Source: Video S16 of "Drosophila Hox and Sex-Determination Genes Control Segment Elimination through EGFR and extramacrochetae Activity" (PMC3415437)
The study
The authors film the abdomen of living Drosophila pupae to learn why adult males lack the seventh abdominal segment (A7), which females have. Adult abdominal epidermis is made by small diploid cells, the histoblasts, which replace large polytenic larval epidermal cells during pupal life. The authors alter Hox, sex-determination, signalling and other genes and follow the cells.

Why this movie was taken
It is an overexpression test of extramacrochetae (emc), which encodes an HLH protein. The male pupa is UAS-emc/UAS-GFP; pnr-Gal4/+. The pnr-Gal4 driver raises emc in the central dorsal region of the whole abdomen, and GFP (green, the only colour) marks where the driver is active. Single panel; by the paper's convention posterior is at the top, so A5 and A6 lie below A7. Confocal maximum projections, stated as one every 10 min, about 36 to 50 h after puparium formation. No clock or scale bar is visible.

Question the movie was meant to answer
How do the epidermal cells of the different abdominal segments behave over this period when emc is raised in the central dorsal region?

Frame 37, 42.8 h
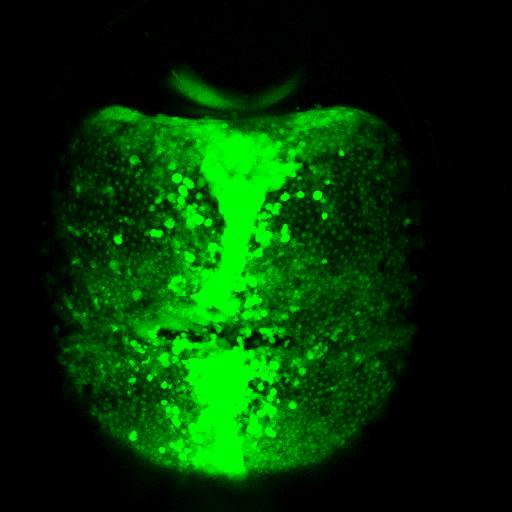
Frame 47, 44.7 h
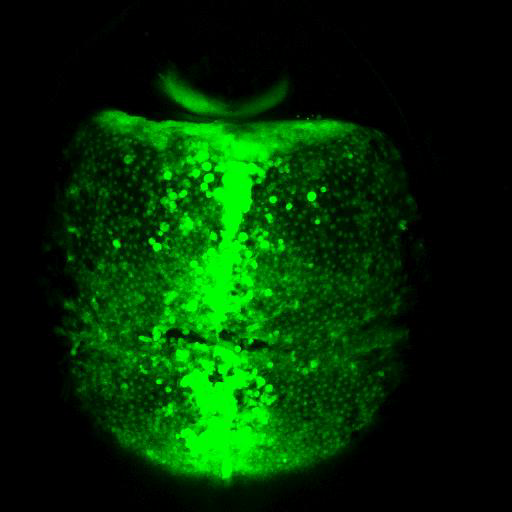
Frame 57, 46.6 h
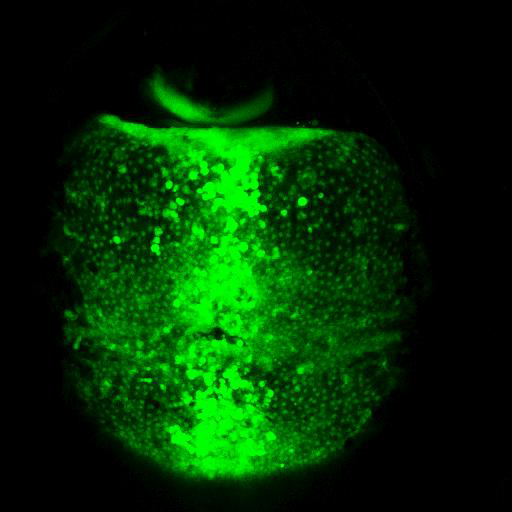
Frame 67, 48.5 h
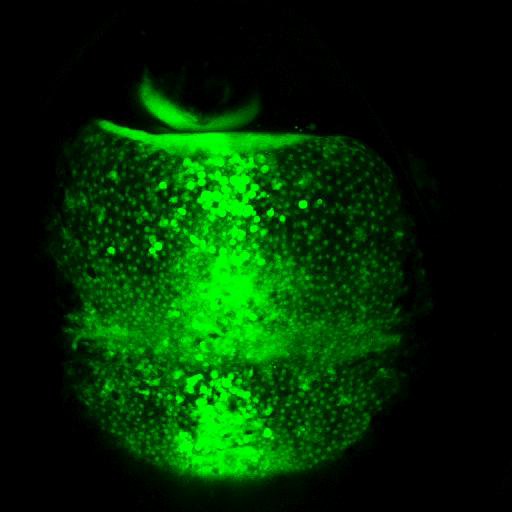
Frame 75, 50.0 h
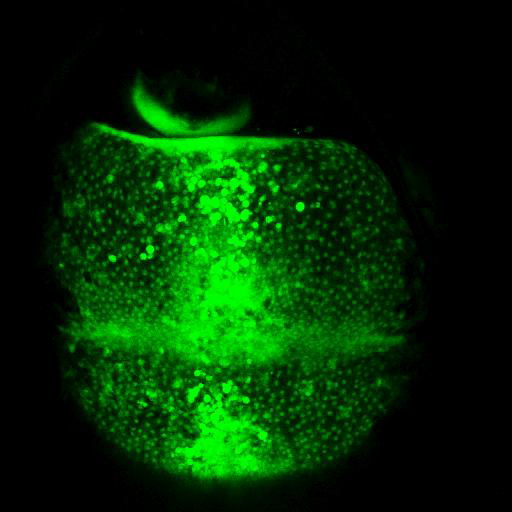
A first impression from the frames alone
The medial GFP domain widens again after the larval seam has narrowed. Frames: the bright midline tissue of anterior A6 is a narrow column at about 43.6-44.3 h. By 46.6 h it is a broader, soft-edged zone, and it persists to 50.0 h as a fine-grained trapezoid. Posterior A6 is different: it keeps discrete spheres on a darker, dotted background. Simple removal of larval cells should only narrow the signal. Inference: medial histoblasts of the pnr domain may now have accumulated visible driver product. Less likely, pnr-domain histoblasts are themselves being extruded and adding new debris. Spread larval debris, tissue in another plane and saturation are the main alternatives. This matters because it may mark when, and in which adult cells, Emc is actually raised.

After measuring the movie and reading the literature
Green midline stripe widens as larval cells leave
In one filmed fly pupa, the green midline stripe in the front of segment A6 widened again by about a fifth while larval cells were leaving, most simply because adult cells already carrying the green label meet there, although debris and later label build-up could not be separated from this.

During pupal life large larval cells of the Drosophila abdomen are squeezed out while sheets of small adult precursors, the histoblasts, close over the dorsal midline. Here pnr-Gal4 drives emc and GFP dorsally. The first reader saw the green stripe in anterior A6 narrow, then widen.

What cannot be tested comes first. There are no sections, nuclear marker, Emc stain or pnr>GFP control without emc, and 0 of 5 other movies opened uses this driver. The cause is inferred from one pupa.

The widening itself is real in that pupa: 5 of 5 width measures rise in anterior A6 (for example 83 to 102 px at one fixed brightness) while the flank stays flat. A5 narrows at fixed brightness. Posterior A6 is less clean than the first reader wrote: it loses its bright core, yet its half-height width rises (47 to 61 px) and it also recovers from a brief minimum. The anterior bias is therefore relative. Most of the change is on the right edge, and the broad base of the late trapezoid is a separate full-width band.

What glows? In anterior A6, 13 of 14 followed patches move inward and 11 of 14 brighten, against 2 of 14 in posterior A6 and 1 of 7 in A5. Two fell, one was flat, and some tracks nearly merge, so this is suggestive only. Dots in the shoulder are not higher in contrast than in the flank and fewer are resolved, so much of the light is diffuse. Larval bodies breaking from the column contribute at frames 47-59.

The proposed timing does not hold as an onset. The paper's Fig. 1E, same driver but with Abd-B RNAi, shows GFP in A6 histoblasts at about 26 h, brighter anteriorly. PMC4207640 reports pnr-Gal4 at 26 h in larval cells and in histoblast rows leading to the midline. In this movie a gradient beside the larval patch is clear by frame 30, before the re-widening, but weak at frame 20 and absent at frame 10; it then strengthens. Arrival of labelled cells and continued accumulation both fit that.

Video S11 is a mixed test of tissue geometry: leading edges are brighter than flank before closure, but later the midline overlaps the right flank.

Fig. S5 displays the narrow and broad stages without comment; the text discusses only the lack of major extrusion.

Verdict: a confirmed, modest re-widening in one pupa, most simply known medial pnr expression becoming visible as larval cells leave (about 60%). It is not evidence for an emc effect or for when Emc first rises. Low interest.

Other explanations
Contributions can overlap; figures are for the main cause.
1. Further accumulation of driver product in medial histoblasts during the movie: about 20%. For: 11 of 14 patches brighten; bins near the edge climb with time. Against: the same rise is expected from packing, thickness or sliding over debris; as an ONSET it is contradicted by GFP at 26 h in Fig. 1E and PMC4207640, though neither is the emc genotype.
2. Break-up and spread of the larval column, debris or blood cells below: about 15% as main cause, and a certain contributor by eye at frames 47-59. For: the glow is largely diffuse; debris persists in S3 and S12. Against: A5, also full of bodies, narrows. A6p is a weaker counterexample because its half-height width rises.
3. Tissue thickness, packing or fold: about 5% as main cause of the A6a shoulder, likely cause of the full-width basal band. S11 is mixed: leading edges are brighter than flank at frame 21 (155-172 against 81-98); later the lowest rows are brighter at the midline (130-200) than left flank (109-134) but overlap the right flank (130-167), and mid A6 is not brighter at the midline.
4. Saturation, gain, drift: unlikely; flank flat and A5 goes the other way.
5. Histoblast extrusion: under 5%. No depth test possible; paper reports no major extrusion in A6.

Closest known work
Nearest: PMC4207640 (opened): pnr-Gal4 starts in larval cells after 14 h and at 26 h is seen in all larval cells and a few histoblast rows leading to the dorsal midline. Same: medial histoblasts carry driver product. Differs: fixed early stage, no emc, no 42-50 h follow-up. Left as new: only the measured re-widening of the stripe in A6a in one pupa.
PMC3415437 (source, opened): Fig. S5 and Fig. 1E as above.
PMC3314956 (opened): larval cells converge on the midline, GFP-positive fragments of dead cells can be seen in one manipulation; no re-widening in the passages returned.
PMC4538364 (opened): no match for pnr or midline.

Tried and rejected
Fixed rows mixed drift with widening, so rows were moved with an average drift. Dot contrast was meant to separate cell label from haze; it does not show brighter nuclei medially and the centre could not be scored. Red His2A signal in S3/S12 as a tissue control was dominated by debris and blood cells. Outward spreading of tissue was rejected because flanks converge. The widest base of the trapezoid was rejected as midline-specific. Corrected on checking: two A6a patches fell, not one; the early gradient is clear at frame 30, weak at 20, absent at 10; S11 supports geometry less than first written. Timing is approximate: Fig. S5 labels look earlier than the supplied clock for similar images (by eye).

